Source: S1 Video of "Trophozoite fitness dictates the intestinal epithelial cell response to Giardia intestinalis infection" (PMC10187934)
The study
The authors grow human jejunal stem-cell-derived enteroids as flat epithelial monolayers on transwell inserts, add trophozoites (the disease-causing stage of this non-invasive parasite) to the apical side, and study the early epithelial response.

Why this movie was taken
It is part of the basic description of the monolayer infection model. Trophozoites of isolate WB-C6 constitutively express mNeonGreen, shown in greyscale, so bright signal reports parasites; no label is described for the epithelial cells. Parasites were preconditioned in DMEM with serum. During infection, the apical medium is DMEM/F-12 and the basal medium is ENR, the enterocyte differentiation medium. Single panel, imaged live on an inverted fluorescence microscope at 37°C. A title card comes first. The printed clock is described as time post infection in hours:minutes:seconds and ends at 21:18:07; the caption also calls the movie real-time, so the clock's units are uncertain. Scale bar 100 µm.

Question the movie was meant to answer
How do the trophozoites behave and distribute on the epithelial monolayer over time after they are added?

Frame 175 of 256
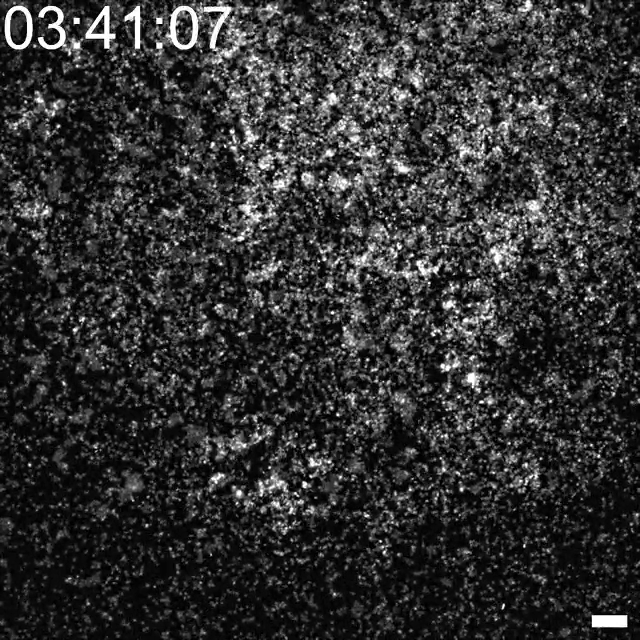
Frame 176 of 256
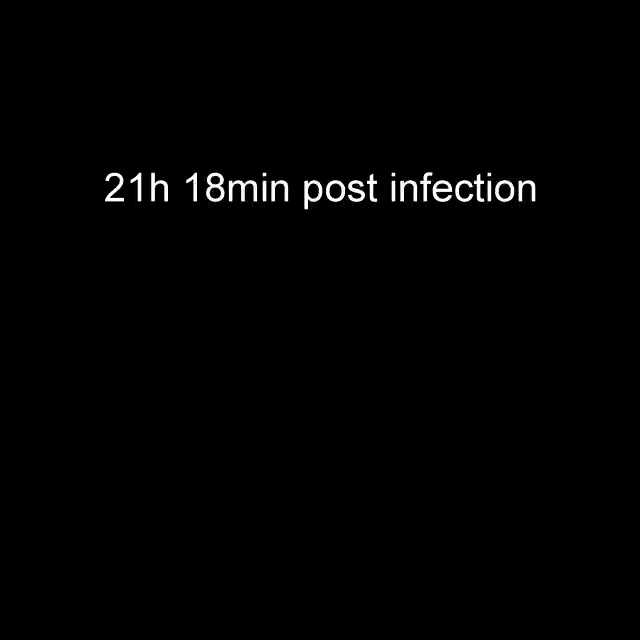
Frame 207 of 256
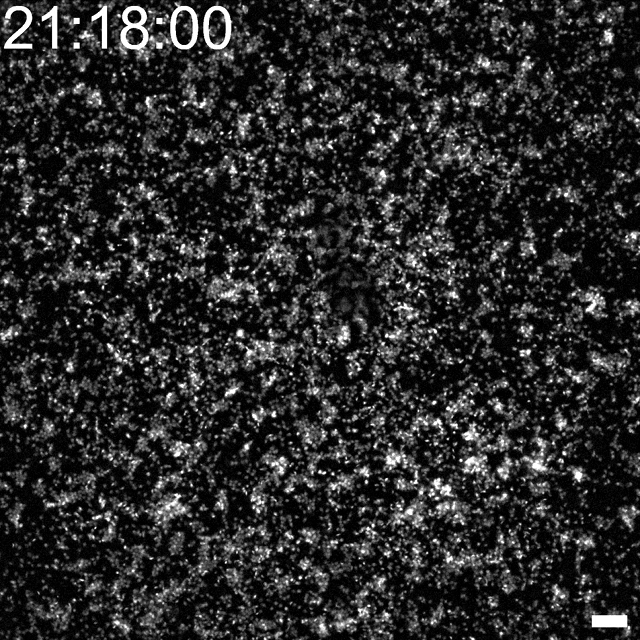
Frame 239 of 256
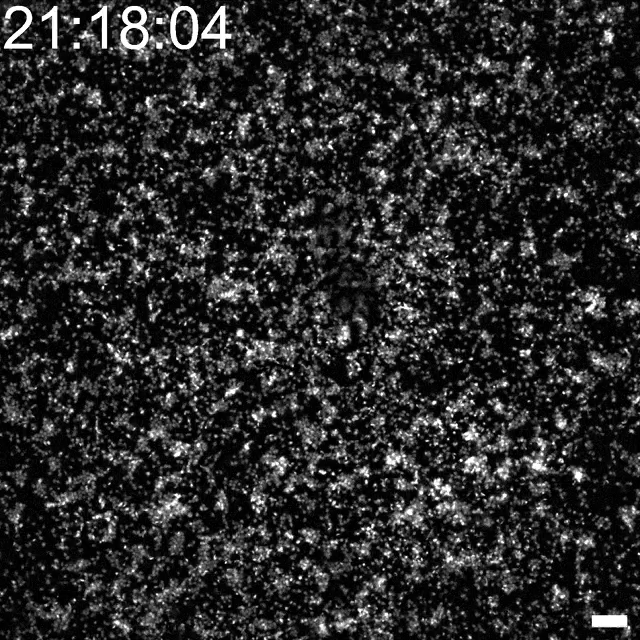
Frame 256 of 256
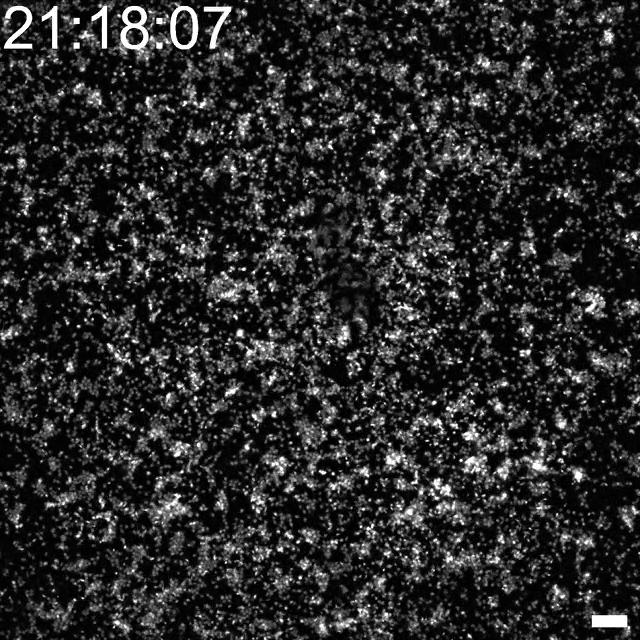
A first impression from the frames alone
Swimmers left between settled clusters loop mostly in one rotational sense. Seen in the frames (earlier notes): a motile minority turns almost on the spot or loops about 15-30 µm across at roughly 10-20 µm/s, and most tracked loops turn the same way. Established: circular swimming with brief stops is known on enteroid epithelium, but that study reported no net direction (PMC8805028). Inference: a shared handedness would arise if the swimmers keep the same face, probably the ventral disc, toward the epithelium, so an asymmetric cell turns consistently. This could be a surface-skimming state that precedes or follows attachment. The tracked sample is small and favours isolated cells in gaps.

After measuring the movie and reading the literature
Circling Giardia parasites nearly all turn one way
In one movie of Giardia on a lab-grown human gut lining, 47 of 55 parasites that kept circling almost on the spot turned clockwise on screen, while 16 of 30 that moved away turned clockwise overall, too few to show a preference.

What could not be tested comes first: the movie has no disc marker, depth or opposing surface, so why the parasites share a turning sense is inference. The true sense is also unknown, because mirroring on the inverted microscope is not stated.

What is seen is clear. By 21 h most Giardia are still, but a small minority in sparse gaps keeps turning. A field-wide detector found 55 sustained rotators; 47 turn clockwise on screen (CI 73-94%), or 39 of 45 after merging neighbours. Shuffled frames give none, and artificial loops of both senses are recovered equally (89 and 92 of 100). Spot linking independently gives 58 of 72. Single cells can be watched stepping round beside still neighbours, and every quadrant is clockwise-rich, which argues against currents. Small steps per frame and the same sign in every-second-frame data argue against aliasing. The circles are about a body length across, median 13 um, at 9-17 um/s, tighter than first described.

Parasites that move more than 40 um show no detectable preference, 16 of 30, and differ from the rotators (Fisher p=0.001), although a modest bias is not excluded. With a looser cut travellers do lean clockwise (42 of 67), and this comes from tracks that also loop. The boundary between the two behaviours is therefore gradual. Earlier time points lean the same way under the strict rule (13 of 16 at 3 h 41, 12 of 16 at 7 min), but a loose rule at 7 min gives only 36 of 63. Whether the bias strengthens with time is undecided.

A shared screen sense suggests that chiral cells keep the same face to the epithelium. Skimming with the disc rim at the surface is described on glass, and planar circling on this epithelium. Swivelling about a loose anchor fits the small circles nearly as well, and impaired cells are possible.

The source paper says only that trophozoites swim and attach; its one track and Figs 1-3 and S2-S3 do not address direction. The group's earlier paper reported circling without net direction. What is new is the strong shared sense of slow, on-the-spot rotators. Handed circling near surfaces is known in other swimmers, and older Giardia-on-glass work could not be read here. The decisive test is a disc marker with depth, at the epithelium and at an opposing coverslip, where the sense should reverse.

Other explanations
1. Pivoting about a loose anchor (partial attachment, debris, swivelling on the disc) rather than looped swimming (about 25%): fits 10-16 um circles equally well, still needs a chiral drive. For: small fixed orbits. Against: some linked loops are larger, top decile about 20 um. Body axis not resolved.

2. Damaged, dividing or unevenly flagellated cells late in culture (about 10%): fits a rare minority at 21 h and the weaker loose bias at 7 min (36:27). Against: strict early counts 25 of 32 clockwise.

3. Convection or vortices turning loose cells (about 3%): against are still neighbours and clockwise excess in all quadrants.

4. Aliasing of fast counter-clockwise spin (about 1%): would need about 320-345 degrees per frame; every-second-frame data keep the sign.

5. Detector or display artefact (about 1%): injected senses recovered equally, shuffles 0:0, second method agrees. Re-encoding injected loops through video compression was not tested.

6. Selection of gap cells: cannot set the sign; recovery is 0.85-0.94 across density.

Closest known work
NEAREST: PMC8805028 (opened), same group, Giardia WB-C6 on jejunal enteroid monolayers. Same: local repetitive circling with stops (62% of tracks >100 um cross themselves). Differs: no net direction for Giardia (0.41 degrees per 15 um, large SD) and 41.5 um/s. LEFT AS NEW: a strong common sense among slow, body-sized, on-the-spot rotators (47 of 55). It agrees with the >40 um travellers here (16 of 30), not with all moving tracks here (33 +/- 7 degrees per 15 um clockwise). Chamber, microscope and time differ.

PMC3150270 (opened by keyword): skimming on glass, disc-rim contact, anterior flagella proposed for rotation; no handedness in the passages returned.

PMC4438609 (abstract only): handed circling of E. coli near surfaces; same physical class, another organism.

Older Giardia-on-glass motility papers cited there were not found in the open collection, so an earlier statement of turning sense cannot be excluded.

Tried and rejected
Against or limiting the reading:
- Travellers with extent >32 um do lean clockwise (42 of 67, p=0.05; 24 +/- 7 degrees per 15 um, p=0.001); the lean goes when tracks turning 0.75 rev or more are dropped (22 of 42), a cut made on turning itself.
- 16 of 30 for >40 um travellers has a CI of 34-72%, so a modest bias is not excluded.
- All moving tracks: 64% clockwise; the shortest paths show no bias (66 of 119, p=0.3).
- Loose criterion at 7 min 36:27 (p=0.3), 3 h 41 32:8, 21 h 59:18. Strict counts do not differ by time (p=0.45 and 0.70); the loose 7-min vs 21-h contrast does (p=0.02), but crowding lowers sensitivity at 7 min. Change with time is undecided.
- At 3 h 41 the first coherence detector gave only 4:1 against a shuffled 4:8, and at 7 min 12:4 against 4:0, so it was not usable there; the strict one gives 0:0 shuffled.
- 13 wrong-sign matches in the strict injection test.
- Whole-field circulation near zero: uninformative, contributions cancel.
- A check returned nothing; a check failed.
- Absolute handedness could not be fixed.

